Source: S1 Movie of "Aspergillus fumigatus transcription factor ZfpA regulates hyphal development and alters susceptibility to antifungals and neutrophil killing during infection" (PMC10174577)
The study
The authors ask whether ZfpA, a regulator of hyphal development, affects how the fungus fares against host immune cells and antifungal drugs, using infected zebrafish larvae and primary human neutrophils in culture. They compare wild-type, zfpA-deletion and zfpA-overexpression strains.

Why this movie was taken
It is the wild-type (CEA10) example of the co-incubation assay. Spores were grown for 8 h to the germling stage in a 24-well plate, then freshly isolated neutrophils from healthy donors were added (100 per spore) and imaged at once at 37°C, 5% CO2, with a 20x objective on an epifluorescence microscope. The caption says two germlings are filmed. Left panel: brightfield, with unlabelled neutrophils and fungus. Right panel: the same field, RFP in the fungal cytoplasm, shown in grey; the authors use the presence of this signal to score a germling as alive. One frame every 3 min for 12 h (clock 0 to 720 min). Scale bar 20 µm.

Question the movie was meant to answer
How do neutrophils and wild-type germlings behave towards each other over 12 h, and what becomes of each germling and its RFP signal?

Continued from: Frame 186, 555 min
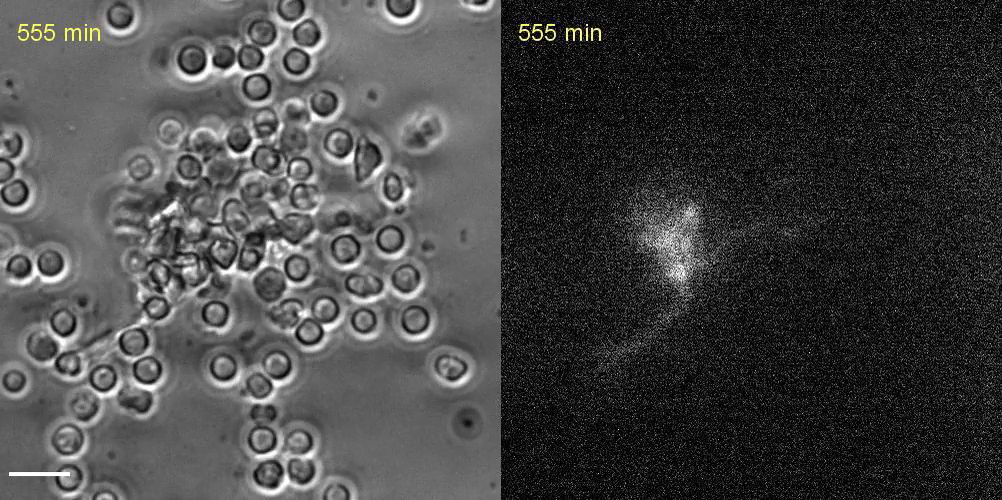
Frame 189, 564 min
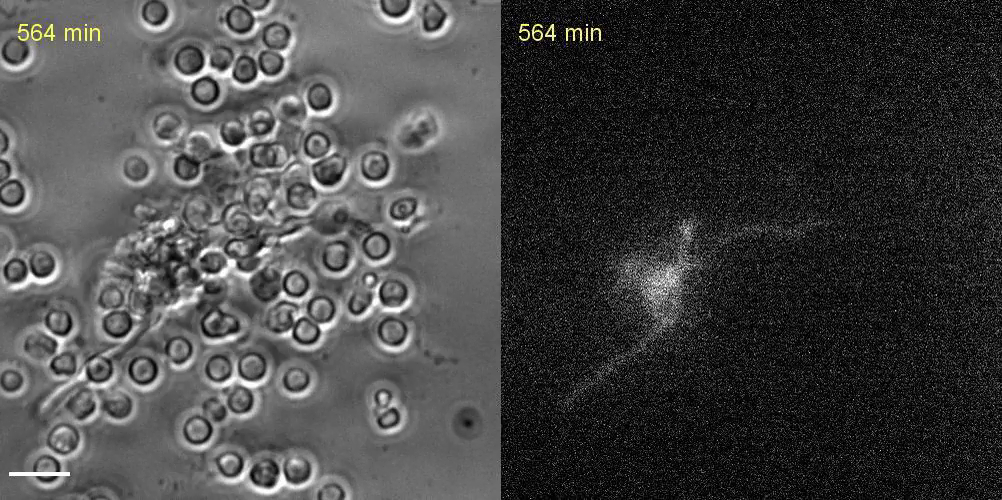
The surviving germling remains alive as a branched hypha, and the neutrophils keep shifting its loose arm without killing it. Its lower arm gained about 15 µm of visible reach by 558 min, then stayed near 45-50 µm. A single jump followed by a plateau fits flattening into focus better than growth. The long tube sharpens again, but its tip has not advanced, so its earlier dimming was probably defocus.

The RFP haze swung from the upper side of the body to below it at 561 min, then back beside the junction by 564 min. Leaked protein would not be expected to do this, so the haze is probably the upper arm, still out of focus. The neutrophils around the junction contracted from flat, angular cells into a refractile pile, probably pulling on it.

Both outstretched filaments stay largely uncovered. Two neutrophils beyond the swarm are separating into smaller bodies, probably by apoptotic blebbing, though adjoining fragments could look similar. The other germling remains dark.

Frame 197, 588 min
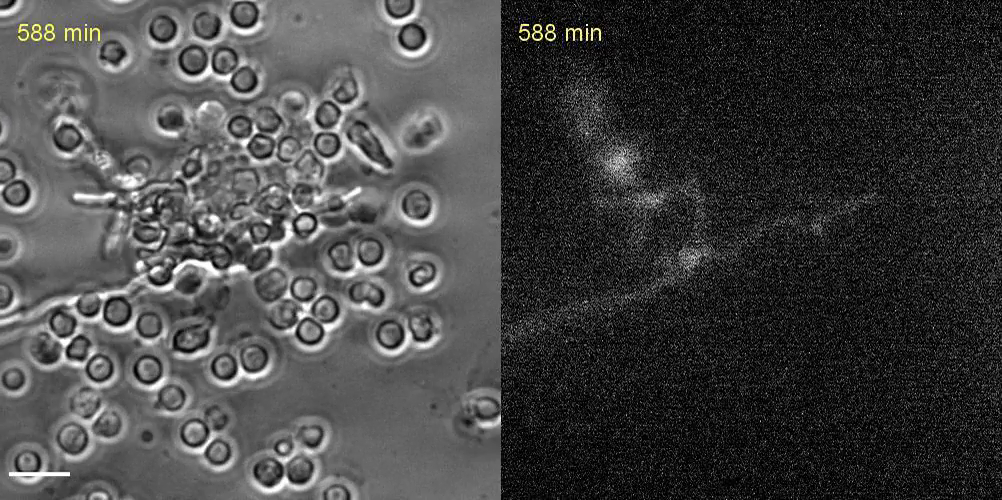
The surviving fungus is now growing as a branched hypha that the neutrophils hold and turn but do not contain. The long tube's tip advanced in small steps to about 15 µm beyond its 564 min position. The body drifted the same way, so true elongation is probably nearer 10 µm, despite dark neutrophils lining the tube. The lower arm also lengthened gradually, from about 45 to 54 µm by 585 min. Progressive gains fit tip growth better than the earlier sudden jumps did, although refocusing may add to them.

Between 585 and 588 min the body pivoted and opened out. The haze beside the junction gave way to a looping RFP strand, a bright spot and a still-blurred end, supporting a folded upper arm over leakage. Short filaments now project from that side, probably branches, while the refractile pile spread flatter. The lower arm runs out of view after at least 70 µm, mostly newly exposed length. A polarized neutrophil patrols near the long tube's tip without stopping it. The other germling is still not identifiable by RFP.

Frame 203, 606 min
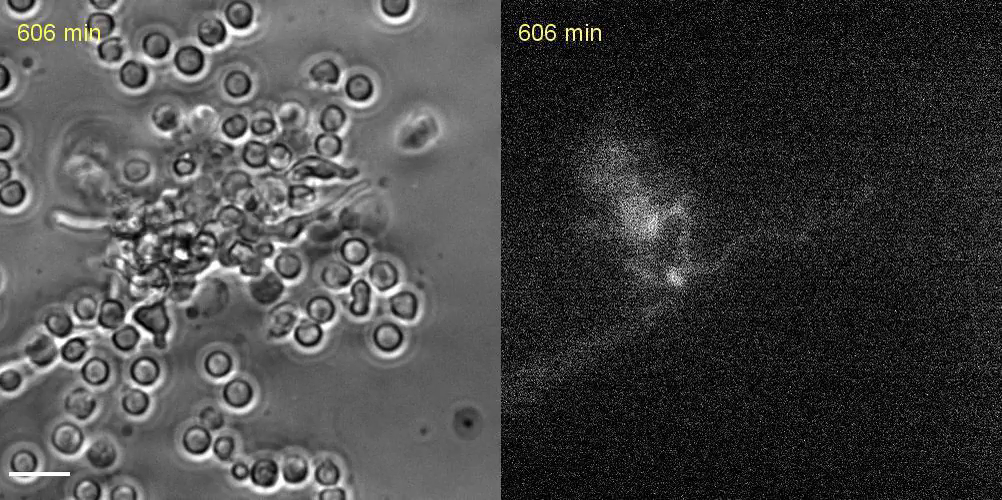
The fungus stays alive and branched, while neutrophils pivot it back and forth. At 591 min its upper arm folded from a spread position into a bright patch beside the junction, the lower arm swung about 20° away, and the refractile neutrophil pile bunched in the same direction. From 597 min the upper arm gradually reopened, with a looped RFP strand, a separate bright junction and the short filament projecting past the swarm all returning by 600-603 min. This reversible cycle fits neutrophils pulling and then yielding, and further weakens leakage as the source of the haze, since the cytoplasmic signal keeps returning to the arm.

New growth is not measurable here: the lower arm runs out of view, and the long tube's end has added nothing in 18 min. It has, however, kept the reach it gained by 588 min through several changes of pose, which supports that gain as real elongation. Both filaments have dimmed and blurred since 600 min, more consistent with tilting than death. Polarized neutrophils now lie near the long tube's tip and close to the lower arm. The other germling remains unidentified.

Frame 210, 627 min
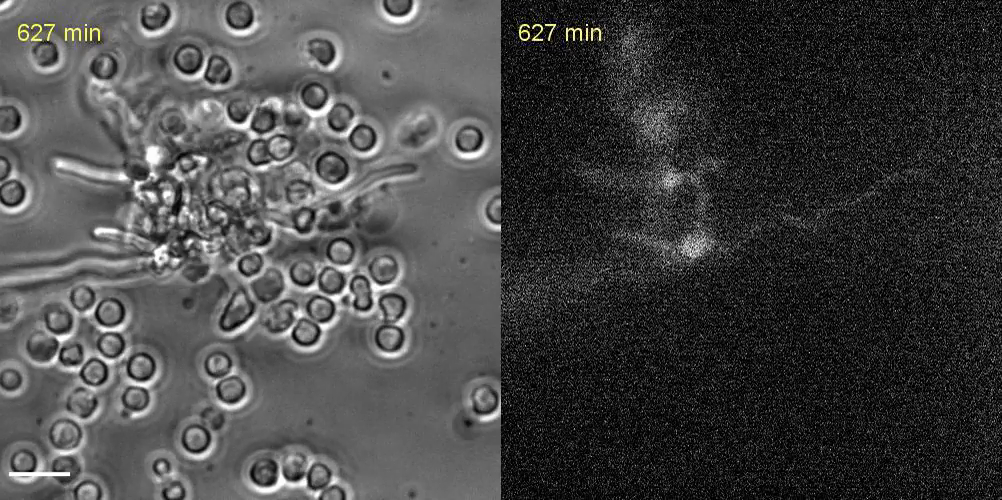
The fungus is alive and now shows itself as a many-armed young colony that the neutrophils can turn but not enclose. Until 612 min the upper arm was still folded into RFP haze. By 618 min the body had shifted about 12 µm, the lower arm had swung about 20°, and the upper arm had opened outward, carrying the refractile neutrophil pile along. The upper arm partly refolded at 621 min, then reached out again, fitting repeated pulling and yielding.

This pose exposes two short filaments beside the pile, each roughly 25-30 µm long. RFP extends into both, supporting my reading of them as living branches. Most of the long tube's roughly 14 µm advance came with the body shift, so little growth is demonstrable.

Round neutrophils beneath the lower arm stayed put as it swept past, so they were probably not gripping it. Attack remains concentrated on the centre, leaving most hyphal ends bare. The other germling remains unidentified.

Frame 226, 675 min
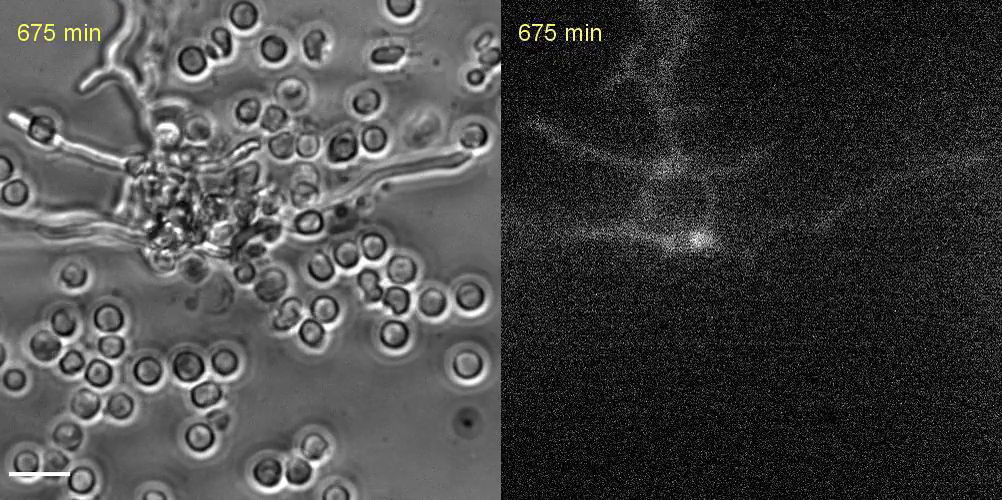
The living fungus is now clearly growing by tip extension at several ends at once, so neutrophil restraint at its centre is failing to stop it. The long tube advanced steadily by nearly 20 µm, against about 3 µm of drift at its bright base, or roughly 20 µm per hour. The upper short branch lengthened from about 25 to 45 µm, and a hypha emerging on the opposite side of the clump gained around 15 µm, with RFP in both. Similar, progressive gains in tips pointing different ways cannot all come from tilting, so the growth I could not demonstrate at 627 min is now well supported.

The upper arm came into focus from about 660 min as a forked, RFP-bearing hypha, probably a lateral branch exposed by a small tilt. The body no longer swings widely, perhaps because neutrophils are tiring or its longer hyphae brace it. The neutrophils stay packed at the core; round ones touch two tips without halting them, and no new swarm forms there. The other germling remains unidentified.

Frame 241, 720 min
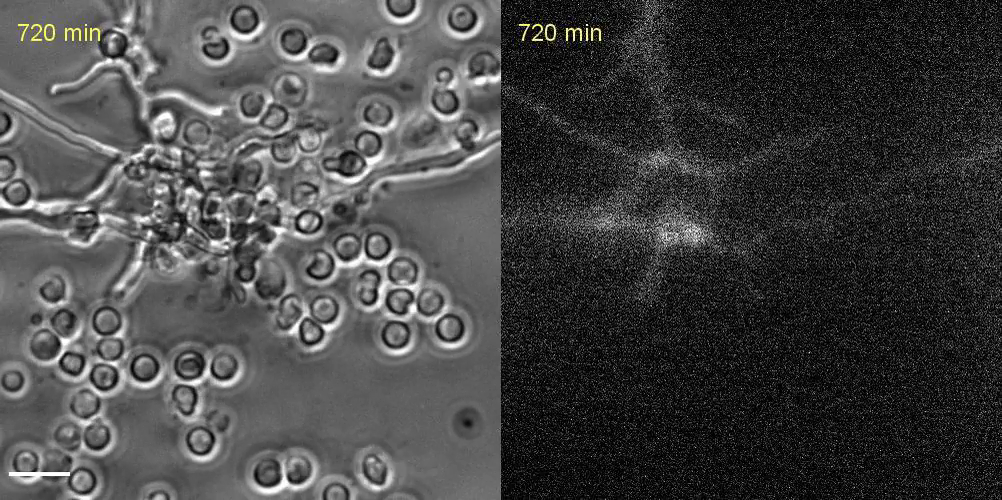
The living fungus ends the assay as a branching young mycelium that has outgrown its attackers. A new branch emerges from the swarm's underside at about 690 min and lengthens steadily to roughly 20 µm by 720 min, with RFP following into it. The fork's inner arm gains nearly 10 µm, a side shoot near its base reaches about 25 µm, and a branch opposite adds 15-20 µm, while the upper short branch and the long tube grow out of view. Gains in so many directions mean that tip growth and new branching both continue despite the packed core.

Neutrophils still respond, but one by one: individual cells reach the fork and wrap the lower hyphal bundle by 714 min, without a new swarm or visible halt. Core cells look looser and rounder, perhaps exhausted or dying.

RFP is fainter yet fills the new growth, favouring dilution, thin hyphae or bleaching over death. The other germling never identifiably regained RFP, so it was probably killed early, although tangled hyphae could conceal a recovery.

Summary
Neutrophils attack *Aspergillus* germlings too long to engulf by swarming and pressing oxidants and granule proteins onto the wall, while the fungus survives if its tips keep building new wall and cytoplasm. That chemistry is known from other work; this movie shows the cell behaviour. Neutrophils already touched the pair at 0 min and formed a cluster of 25-30 cells by 90 min. One germling lost nearly all its RFP between 60 and 66 min, leaving a faint residue in the densest mound. The other kept RFP but stayed about 20 µm long until roughly 320 min, while the neutrophils turned and dragged it. Its total RFP nevertheless rose by about half from 170 to 280 min, so it probably kept making cytoplasm. It then grew visibly: a second tube crept about 25 µm between neutrophils from 366 to 450 min and carried RFP over 50 µm by 459 min. That tube stalled for nearly 2 h as the attack at its base was renewed, while swings and tilting exposed a branched body at 510-540 min. It lengthened again from about 565 min, and from 627 to 720 min several tips extended steadily, the long tube at roughly 20 µm per hour, with new branches emerging. Neutrophils stayed packed at the core but did not enclose the hyphae.

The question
Neutrophils rapidly swarm over both wild-type germlings and restrain them, but the outcomes differ: one is probably killed at 60-66 min, while the other survives, escapes and becomes a branched mycelium. The movie answers this partly. Survival is clear: RFP persists at 297, 513 and 564 min and fills hyphae in several directions at 720 min. Early death is well supported but not proven: RFP collapsed within about 6 min without a blur, and no recovery was seen over the following hours, until the tangle of living hyphae could hide one. In companion movies of other strains, germlings that went dark also stayed dark. Fading peak RFP in the survivor accompanies growth, so it does not indicate death. Two germlings cannot give a survival rate or show what ZfpA does.

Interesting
Growth restraint looks reversible. The survivor barely lengthened for about five hours, then grew, paused and grew again. In other work, neutrophil swarms held *Candida* hyphae back for 10 h or more before they broke out, and also limited *A. fumigatus* growth (PMC7184738). Waning neutrophil activity or fungal stress adaptation could explain this. I am confident of the delay, less of its cause. Adding fresh neutrophils at 300 min, with viability dyes and neutrophil-free controls, would test it.

Neutrophils seem to apply substantial force: at 507-510 min fungal RFP shifted over 20 µm in 3 min as the clump bunched. Rapid movement is certain, neutrophil pulling probable. This might strip or expose wall, or free the fungus. Inhibiting myosin II and imaging in three dimensions could distinguish pulling from passive release.

The survivor branches heavily from the attacked core, while its exposed tips attract single neutrophils but no new swarm. In other work, neutrophil contact induces branching without needing NADPH oxidase, and stalling a tip is enough (PMC5261818). The long stall here could act the same way, or this may be normal colony growth; new tips may mask β-glucan, or the neutrophils may be spent. Confidence in either cause is low. Branch counts in neutrophil-free germlings and in germlings stalled by other means, β-glucan staining and fresh neutrophils would help.

